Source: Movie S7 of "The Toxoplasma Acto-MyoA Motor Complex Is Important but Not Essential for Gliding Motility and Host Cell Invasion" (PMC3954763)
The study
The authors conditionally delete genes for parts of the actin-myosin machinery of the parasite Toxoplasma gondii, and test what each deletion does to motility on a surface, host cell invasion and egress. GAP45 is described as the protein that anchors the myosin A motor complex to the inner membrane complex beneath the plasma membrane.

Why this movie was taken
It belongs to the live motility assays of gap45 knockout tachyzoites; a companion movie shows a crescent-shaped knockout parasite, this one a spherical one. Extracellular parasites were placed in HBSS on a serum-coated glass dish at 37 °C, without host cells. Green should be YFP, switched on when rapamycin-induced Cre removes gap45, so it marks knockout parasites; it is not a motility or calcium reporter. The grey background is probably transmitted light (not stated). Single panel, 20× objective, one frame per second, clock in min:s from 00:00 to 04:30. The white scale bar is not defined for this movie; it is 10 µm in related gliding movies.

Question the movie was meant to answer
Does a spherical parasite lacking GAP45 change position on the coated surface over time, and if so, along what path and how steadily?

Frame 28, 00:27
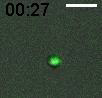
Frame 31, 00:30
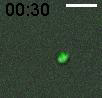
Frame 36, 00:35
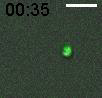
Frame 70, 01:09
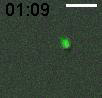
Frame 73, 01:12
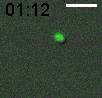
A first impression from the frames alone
A round-to-oval gap45 knockout keeps to one circle of about 4 µm radius, in one rotational sense, through every hold. From 00:27 to 04:04 the parasite goes about 1.7 turns counterclockwise as displayed around a nearly fixed centre. The lap-two arcs lie within about 0.7 µm of lap one (if the bar is 10 µm). After each hold of up to about 35 s it resumes the same sense. Normal tachyzoites also circle counterclockwise, and the crescent's curve is often invoked to set the path, yet here the crescent is missing. Inference: handedness and radius may come from something that survives loss of shape, such as the spiral subpellicular microtubules or a lateral asymmetry of the adhesion and traction zone. A swing on an invisible tether or membrane trail fixed near the centre could also keep the radius constant and the body tangential.

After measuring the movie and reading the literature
One rounded parasite still circles the usual way
One Toxoplasma parasite that has lost its crescent shape, along with the protein that anchors its motor, still glides stop-and-go around one small circle, in the same direction as the three crescent-shaped parasites filmed in the same study and with a radius in or near their range.

The tests that would establish a cause were not possible: many spherical cells, blocked actin, stained trails, labelled microtubules. What follows concerns 1 of 1 spherical gap45 knockout.

Tachyzoites normally circle counterclockwise on flat surfaces, and their crescent and cytoskeleton are thought likely to shape the curved path. Movie S7 asks what happens when the crescent is gone. For 27 s the cell wanders without direction (9 forward and 11 backward displacements). It then follows one circle of radius 3.85 µm, rms 0.20 µm, for 1.73 turns counterclockwise as displayed. It moves in bursts; all 6 holds that end are followed by the same sense, with no backward displacement over 0.3 µm. None of 2000 sign-randomised paths was as circular. The slightly oval body keeps its long axis near the tangent in 20 of 21 sectors, so it turns as it travels.

All 3 crescent cells in the gliding movies opened circle in the same sense. Radius agrees only loosely: the crescent gap45 knockout, the closest match, runs at 2.6-3.1 µm. I therefore keep the claim about sense and drop conservation of radius.

Active gliding is the best reading, because a passive tether should allow reversals. The images cannot exclude a faint tether: the control strip's halo would hide a weak line. A self-laid trail could help lap 2 follow lap 1, but cannot explain lap 1. Other results against or qualifying the reading: the grey channel did not co-rotate, and the myoA knockout track had 6 backward displacements, possibly tracker jumps.

Why the cell turns that way is inference. Spherical cells keep an intact conoid, rhoptries and micronemes; residual oval shape may also matter.

The paper reports the event itself: the legend calls it circular gliding of a spherical knockout, and speeds are pooled in Figure 5F. Sense and radius are absent from the passages read and figures opened. Related work points both ways: rounder GAPM1a-depleted Toxoplasma still leaves trails, misshapen Plasmodium sporozoites mostly stop circling, and an actin-flow model needs asymmetric shape for consistent chirality.

One cell has a 50% chance of matching the usual sense by luck. Scoring sense against aspect ratio in many spherical knockouts would decide it; random sense would refute the broader reading.

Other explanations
1. Passive swing on a tether. For: near-fixed centre and radius, tangential body. Against: a passive cell should reverse, but there were 0 backward displacements over 0.3 µm, and holds jitter by 0.1 µm or less. Imaging cannot decide it: the inward strip (-0.44) was no brighter than the tangential control (2.84), whose halo would hide an added line of up to about 2 units, so only lines of several units would show. About 5%.

2. Active cell guided by its own membrane trail. For: lap 2 roughly retraces lap 1. Against: it cannot explain lap 1. Untested. About 20%, for lap 2 only.

3. Residual oval or apical shape sets the path. For: aspect 1.18; the actin-flow model needs asymmetric shape. Against: sense unchanged with the crescent lost. About 30%.

4. Chance. Within the cell, excluded. Across cells, a randomly chosen sense would match with 50% probability, and n is 1.

5. Stage drift or frame artefact. Against: still for tens of seconds in holds, body axis turns with path, no duplicates. Under 2%.

6. Residual GAP45. The population lacks detectable GAP45 by immunofluorescence and blot at 72 h; this cell was not stained.

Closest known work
Nearest: PMC3954763 (source, opened). Same cell, same circular gliding. Left as new: sense, radius and stop-restart behaviour of this one cell.

PMC3906025 (opened): states that tachyzoite circular gliding is counterclockwise, and that crescent shape and cytoskeleton likely shape the curved trajectories. Its shorter, wider TgPHIL1 knockout had no significant 2D motility difference in earlier work. Differs: not spherical, GAP45 present.

PMC6344517 (opened): GAPM1a-depleted Toxoplasma is shorter and rounder with disrupted microtubules, yet trail frequency is unchanged. No sense or radius in passages read.

PMC11631758 (opened): actin-flow model in which asymmetric shape is necessary for consistent chirality; it also cites gliding without a chiral microtubule basket. No rounded mutant in passages read.

PMC3402405 (opened): misshapen Plasmodium IMC1h-KO sporozoites meander (89%); 11% circle counterclockwise (wild type 75%). Opposite outcome, different genus.

PMC3323635 (opened): pear-shaped Babesia merozoites glide helically; no circling.

PMC4231161, PMC4742064, PMC6611640 (opened): nothing on circling of round cells in passages read.

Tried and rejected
Radius conserved across genotypes: narrowed, because S6 (2.6-3.1 µm) is smaller than S7 and whole-movie radial spread in S1 and S6 is wide (1.4-5.3 µm). Tether search: weak, see rivals. Zero backward steps as a general property: S7, S1 and S6 had 0, but S2 had 6 (largest 1.5 µm), perhaps tracker jumps seen as spikes in its angle plot. Grey-channel co-rotation: went against body rotation. Frame-weighted axis R of 0.81 was dominated by holds, so it was replaced by the sector-weighted 0.88. S6 bar read as 10 µm: rejected on pixel size. 00:00-00:27 as part of the circle: rejected.

